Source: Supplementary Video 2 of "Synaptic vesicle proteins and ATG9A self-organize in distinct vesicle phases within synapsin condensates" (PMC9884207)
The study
The authors express vesicle proteins with synapsin in COS7 fibroblasts and in cultured mouse hippocampal neurons, and ask how vesicles are clustered and which proteins share a cluster.

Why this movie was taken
It is the neuronal test of 1,6-hexanediol, an alcohol used to probe liquid-like assemblies. Live mouse hippocampal neurons (14-18 days in culture) express EGFP-SCAMP5 (green, an integral synaptic vesicle membrane protein) and mCherry-synapsin (red, a vesicle-associated protein); overlap looks yellow. The paper takes bright puncta along peripheral axonal branches at rest to be presynaptic vesicle clusters. The related figure describes 5 min of hexanediol (3% in Tyrode buffer), then washout; printed labels mark the treatment stage (the last frame reads "+ Washout"). Single panel, spinning disk confocal. The printed clock (min:sec) runs from 00:00 to 16:35; the default interval in the paper is 5 s, not confirmed for this file. Scale bar 20 µm.

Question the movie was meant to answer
Does the distribution of the two proteins along axons change during hexanediol treatment and after washout, and if so where and how fast?

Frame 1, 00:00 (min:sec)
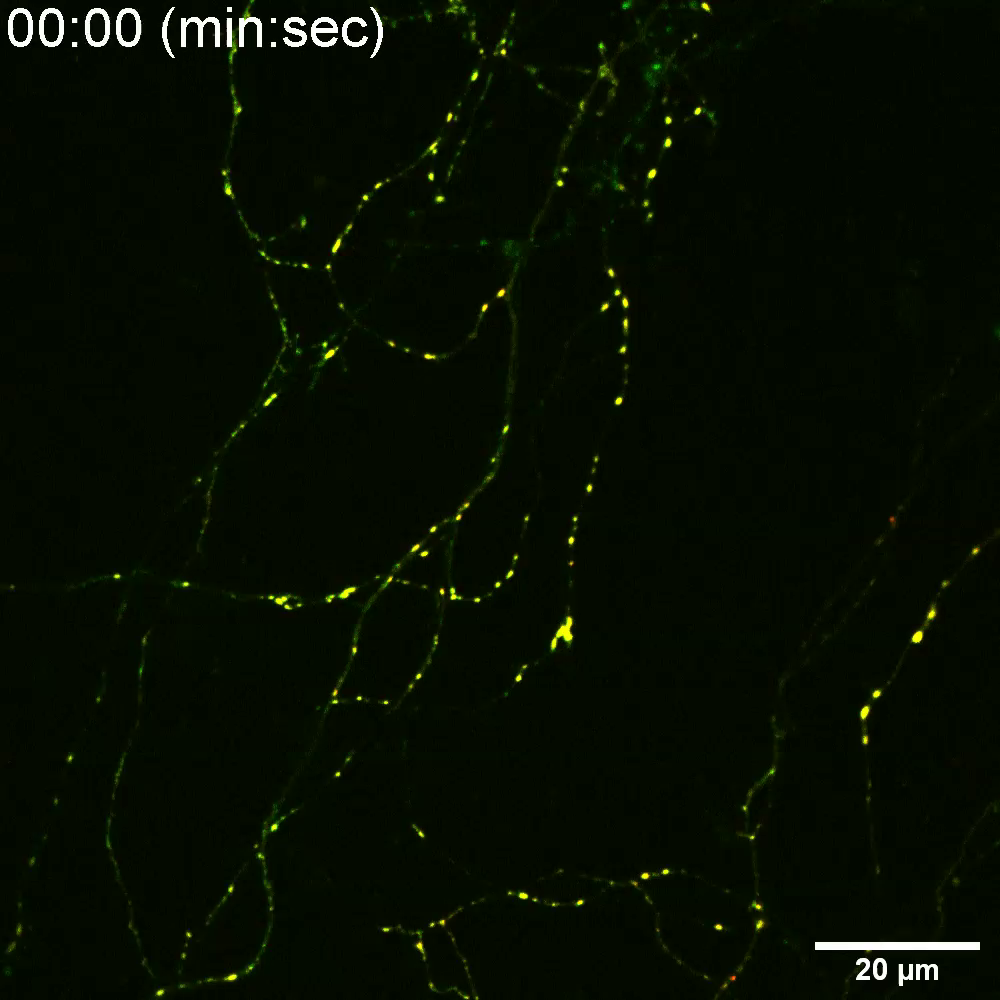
These are axons of hippocampal neurons at two weeks or more in culture, old enough to carry en passant boutons, swellings where neurotransmitter-filled vesicles are held for release. SCAMP5 spans the vesicle membrane, so its signal reports the vesicles themselves. Synapsin is a soluble protein that binds the vesicles' cytosolic face and, from other work, helps gather them into a cluster with no enclosing membrane, probably through weak multivalent contacts; it partly disperses during firing and returns at rest. Hexanediol weakens such contacts, so it should test whether they keep vesicles together, although it can also disturb membranes and other cell structures.

The system appears to be at rest, with no treatment label yet printed. Both proteins are concentrated in the same discrete puncta, strung like beads along thin branches, with little signal in the axon between them, as expected if most synapsin is bound to clustered vesicles. Cluster size varies, and a few large, irregular accumulations may be several adjacent boutons. Some thicker processes carry a faint continuous signal of both proteins, probably an unclustered or travelling pool, and a few fine patches are richer in SCAMP5, perhaps membrane outside synapsin-bound clusters or uneven expression between neurons.

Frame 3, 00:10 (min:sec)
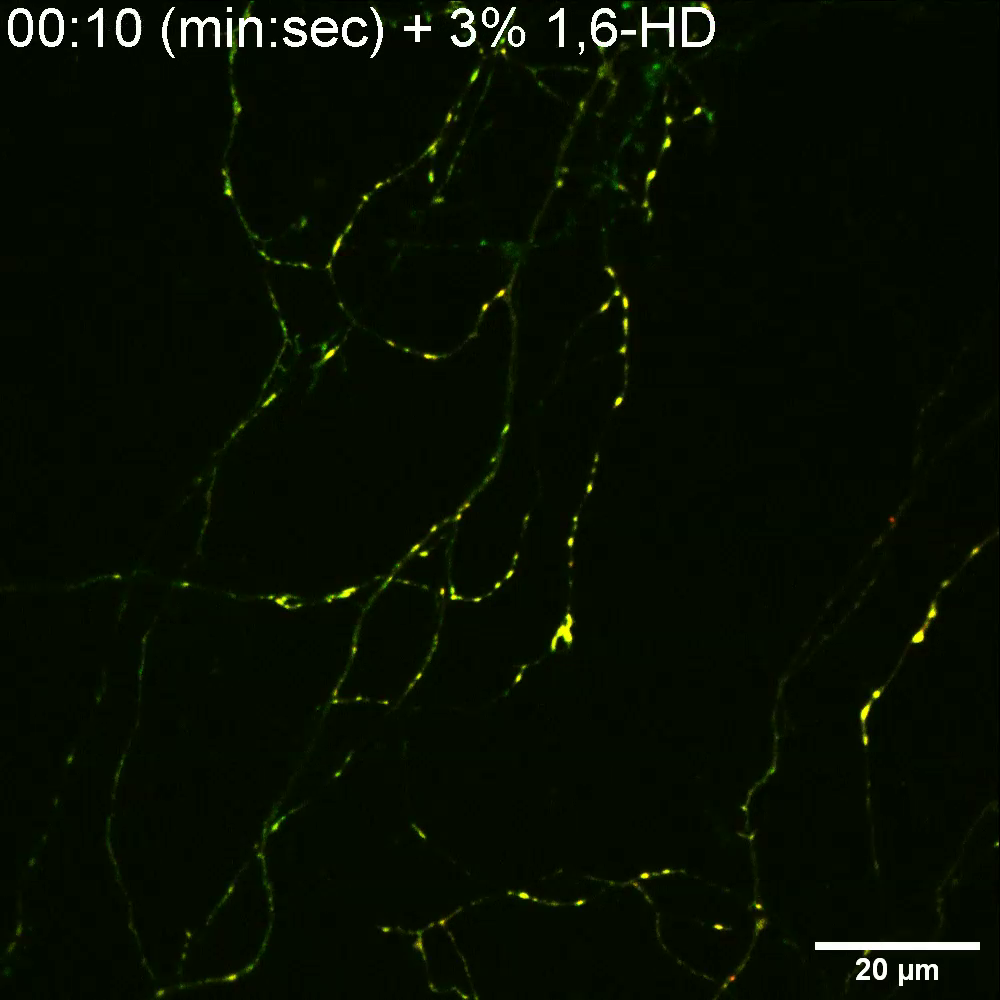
Vesicle clusters seem to start loosening as hexanediol reaches the axons. At rest they held still for the first 5 s, but within the next 5 s, as the treatment label appears, many round puncta become elongated along their own branch, and several gaps between beads fill with faint signal. SCAMP5 and synapsin still overlap and shift together, so vesicles are probably moving with synapsin still bound or close by, rather than synapsin leaving an intact cluster. That fits weakened contacts between vesicles, with the narrow axon channelling the spread along its length.

The change is partial: most clusters keep their positions, the large accumulations stay bright, and many smaller puncta only dim. Because the stretching follows branches of different orientation, a focus shift on adding solution is unlikely to explain it all, though it may account for some dimming. About 250 mM of added solute could also briefly shrink axons osmotically and reshape boutons, so this step alone does not prove that the clusters are dissolving.

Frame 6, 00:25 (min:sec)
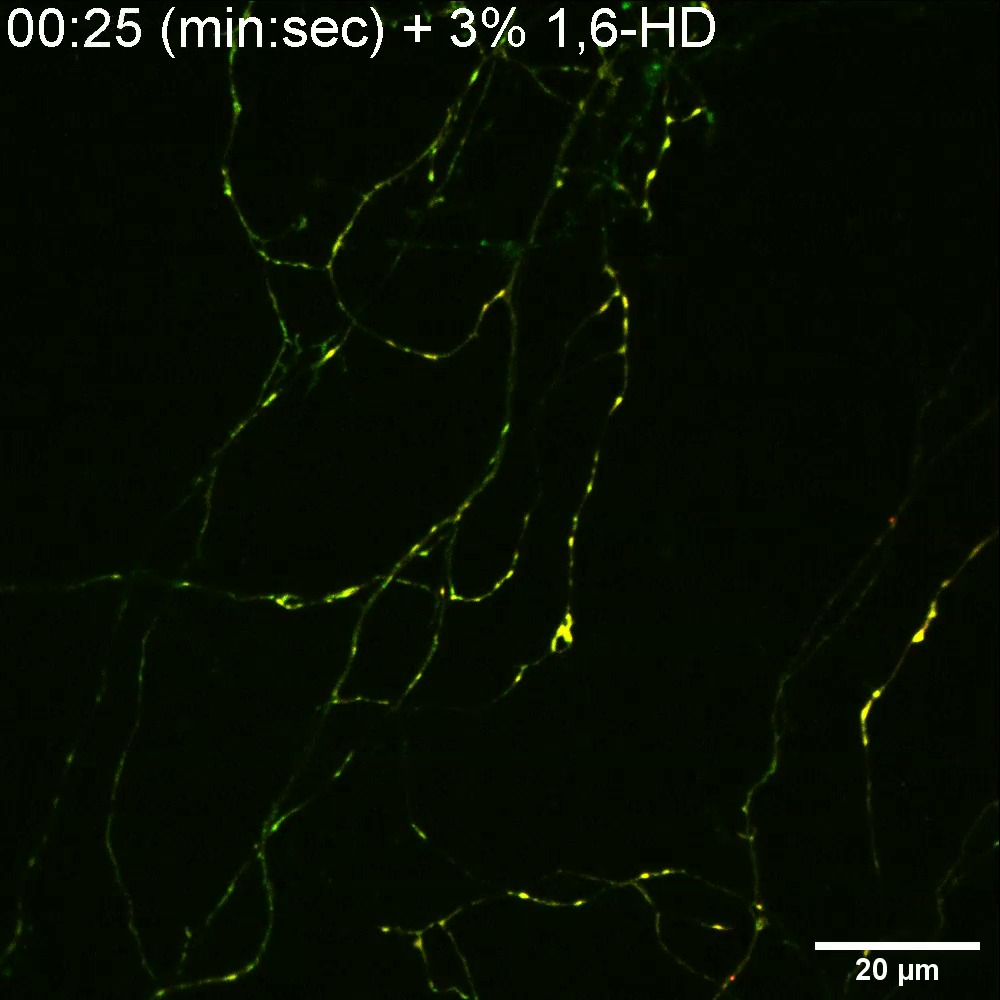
Vesicle clusters keep loosening, and the released material is spreading into the neighbouring axon. Over these 15 s many small beads dim and blur along their branch, most clearly on the curved axon and the beaded branch beside it, while the stretches between them gain a faint, continuous signal. Beads lose and links gain both proteins at the same time, which is redistribution rather than bleaching or defocus. The change builds gradually from frame to frame, as expected if contacts fail progressively and freed vesicles diffuse a micrometre or so.

SCAMP5 and synapsin still largely overlap, so vesicles are probably dispersing along with synapsin. At this resolution, however, SCAMP5 delivered to the axon surface by vesicle fusion, with synapsin spreading separately in the cytosol, could look similar. The largest accumulations stay bright, perhaps because they hold more vesicles or are packed more tightly, but they also shed material: one that began as two arms around a dark gap now sends faint signal of both proteins along a thin rim joining the arms. Material is therefore probably filling an axon that already curves back on itself, rather than a bouton opening up.

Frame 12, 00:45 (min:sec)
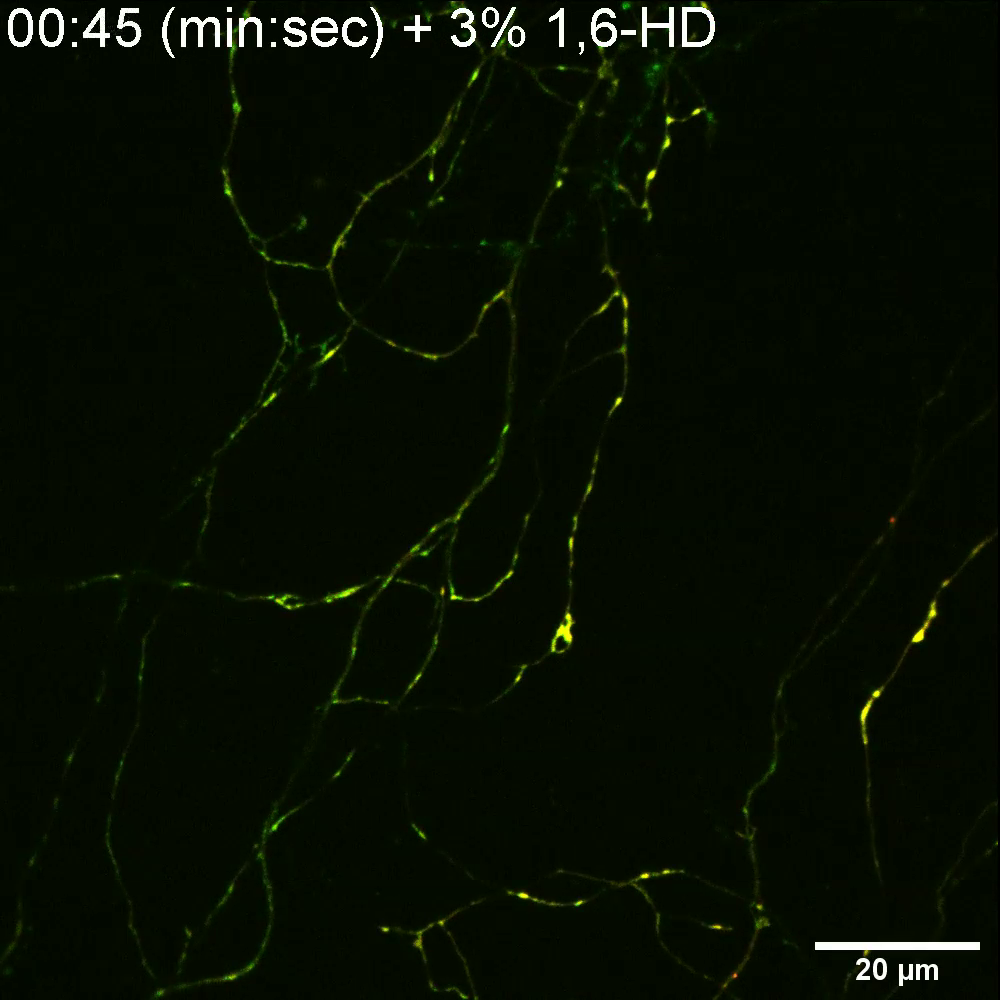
Hexanediol continues to loosen the smaller vesicle clusters, and the axon is becoming more evenly filled. On the beaded branch, puncta shrink or dim over these 20 s while the links between them brighten, and two fine side branches near its upper end can now be followed for several micrometres. The change is steady, with no sudden collapse, and by now most of the signal that will quickly leave the small beads seems to be out: their brightness has fallen by about a third for synapsin and slightly less for SCAMP5.

Both proteins remain along the same processes, but synapsin has spread a little more than SCAMP5. Its share has fallen in the beads and risen in the links, which bleaching of mCherry could not do; some synapsin probably comes off the vesicles and diffuses ahead of them. The reach into the side branches is long for vesicle diffusion alone, so soluble synapsin, transport or SCAMP5 in the surface membrane may contribute.

The largest accumulations stay bright and in place, so dispersal is still incomplete. On the looped one, the thin rim that closes the gap keeps filling while its dark centre is no darker than at rest, so the material is outlining a pre-existing curve of axon.

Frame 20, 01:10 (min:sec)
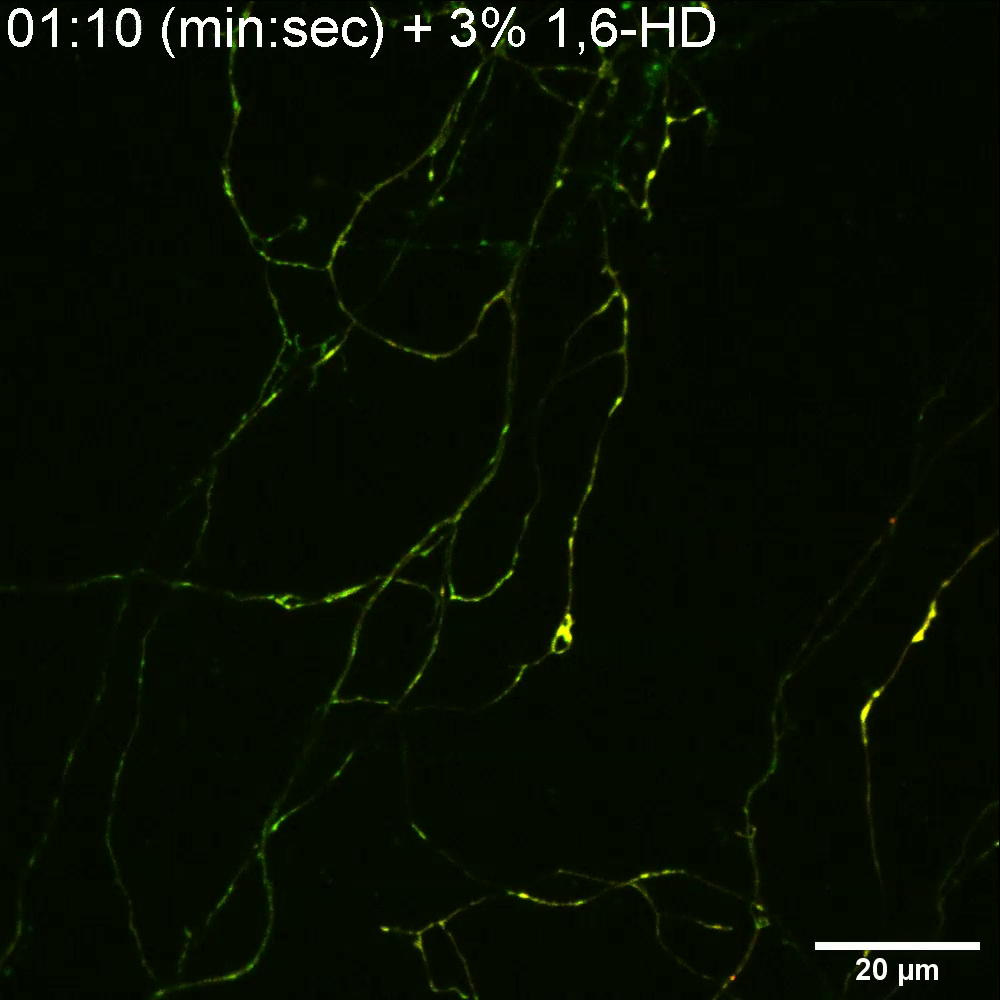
Dispersal from the small clusters appears to be slowing: most of the easily released vesicle material has probably left them. Over these 25 s the weaker beads dim by only a few per cent and the links beside them hardly gain, a much smaller change than in the first 20 s of treatment.

The large accumulations are still shedding. Along the thin stretch of the right-hand axon beyond them, synapsin rises by about a sixth while SCAMP5 barely changes, so synapsin now runs ahead of the vesicles there, as expected if part of it detaches and diffuses freely. On the looped bouton the rim that joins its two arms keeps filling with both proteins. The accumulations themselves still look bright and hold their places; they may contain more densely packed vesicles, or material held by contacts that hexanediol does not break, and saturated signal hides a modest loss.

The thin link between the two right-hand accumulations also looks relatively richer in synapsin than SCAMP5, which fits the same picture, although it was already so at 00:45 and may partly reflect unequal expression or display.

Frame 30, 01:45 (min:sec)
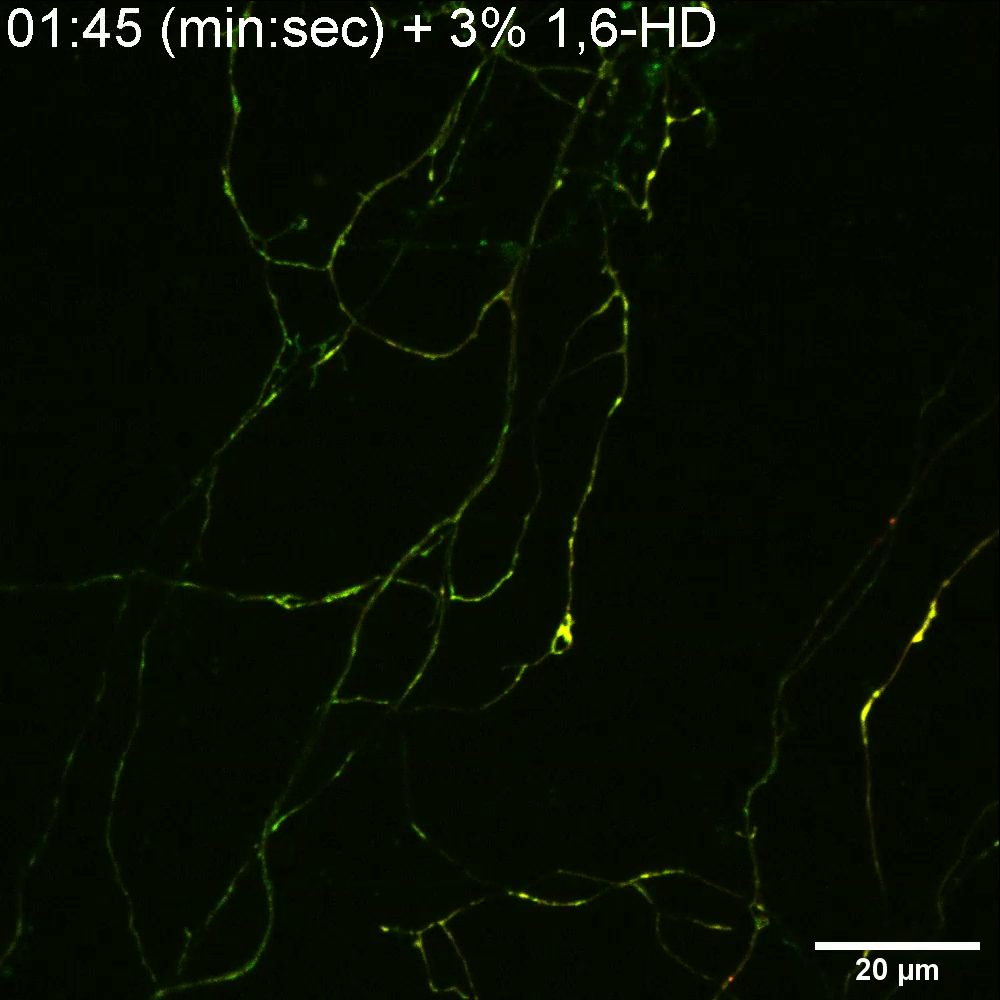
The small clusters have nearly settled into a new distribution under hexanediol, with vesicle proteins spread along the branches and only a little further loss from the remaining beads. Over these 35 s a few weak puncta on the lower and right-hand branches dim slightly, while the fine side branches at the upper end of the beaded branch stay filled. A short spur beside the looped bouton becomes easier to see, probably from slow filling by SCAMP5 and synapsin, though a small movement into focus could also reveal it.

The remaining beads hold their positions, including the one at the bend of the beaded branch. They need not all be surviving clusters: a bouton is wider than the axon, so even evenly dispersed material would look brighter there.

The large accumulations exchange more slowly but are not inert. Synapsin beyond the right-hand ones rises by another fifth or so, whereas SCAMP5 there hardly changes, so the two proteins are now visibly separating along this axon. Synapsin that has let go of vesicles can diffuse down a thin process; vesicles, larger and perhaps still tethered to one another, follow less readily.

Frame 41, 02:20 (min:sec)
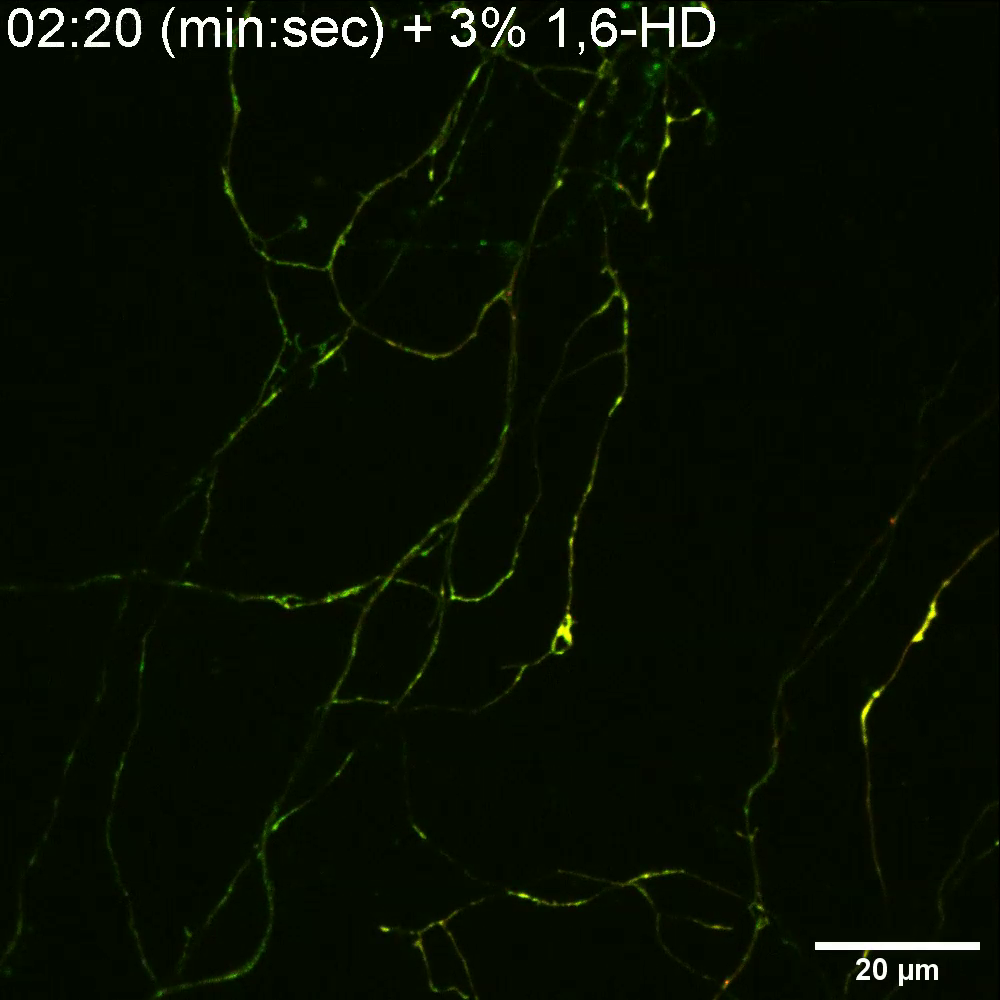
The small vesicle clusters are near a steady state under hexanediol: SCAMP5 and synapsin stay spread along the branches, and beads do not re-form. Over these 35 s the beads dim by a few per cent and the links between them hold, so loss is now slow. The branches stay continuous, so the axons are not visibly fragmenting. The lack of recovery suggests that the contacts remain weakened while the alcohol is present, though only washout can test whether they can re-form.

The right-hand axon is the exception. Beyond its large accumulations the synapsin signal keeps climbing, again with little gain in SCAMP5, so these accumulations are slow sources rather than a fixed pool.

On the thin branch beside them, one small synapsin-rich spot with little SCAMP5 stays put and does not disperse. It is probably not an ordinary vesicle cluster; it could be a synapsin aggregate or an acidic degradative organelle, where mCherry survives but EGFP is quenched. A similar spot appears within the last 10 s where the curved axon meets the thick process, too suddenly for local gathering, so it has probably been carried there.

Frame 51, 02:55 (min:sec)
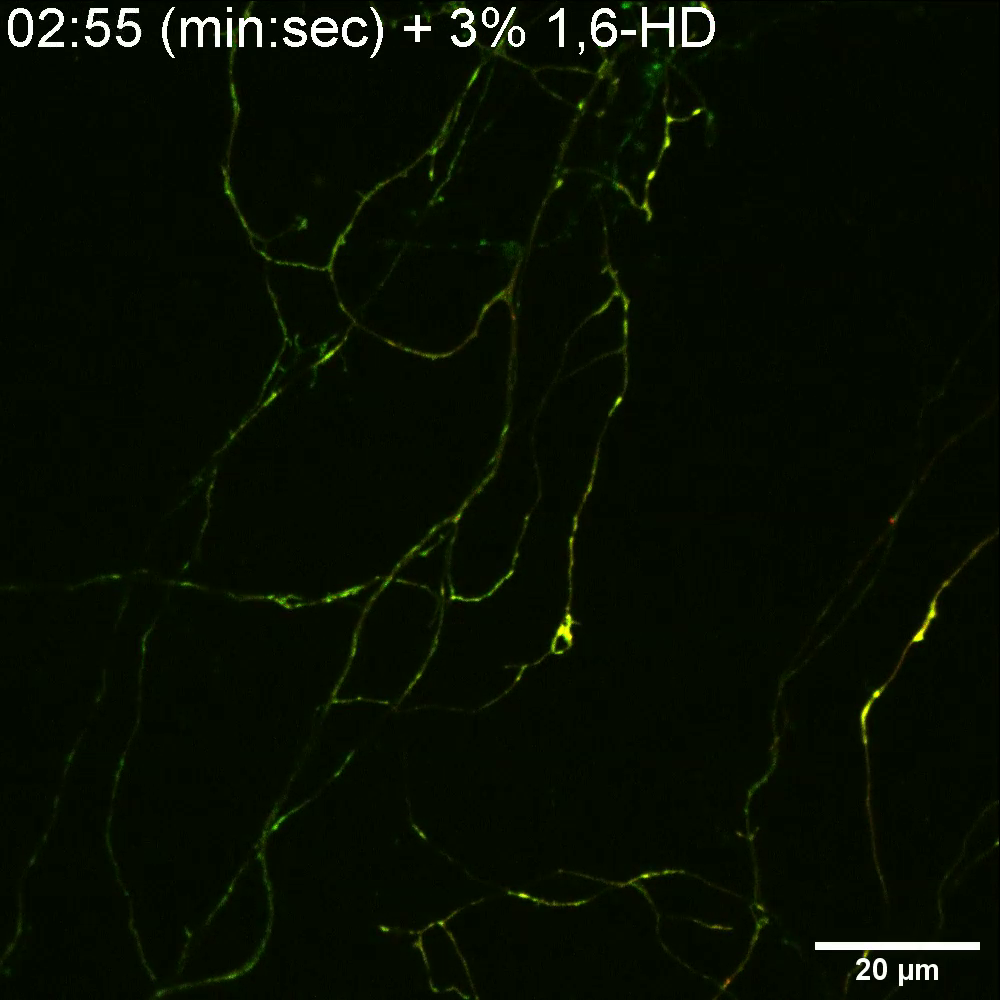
The small clusters hold their dispersed state under hexanediol, while the large right-hand accumulations go on leaking slowly. Over these 35 s the accumulations lose roughly 7% of their signal and the thin stretch of axon beyond them gains about as much in proportion, now in SCAMP5 as well as synapsin, which is redistribution rather than bleaching. Elsewhere the remaining beads keep their places and dim only slightly.

Elsewhere, steady brightness could mean that the easily released vesicles have run out, or that beads and axon keep exchanging material at equal rates; the movie cannot separate the two. Synapsin remains visible in the axons alongside membrane-anchored SCAMP5. If hexanediol had grossly permeabilised the axon membrane, unbound synapsin should have leaked out while SCAMP5 stayed, so that kind of damage looks unlikely here.

At 02:45 a small synapsin-rich spot appears on the thick process and covers about 10 µm in the next 10 s. About 1 µm/s is far too directed for diffusion and fits motor transport along microtubules, so fast axonal transport is still working in the alcohol.

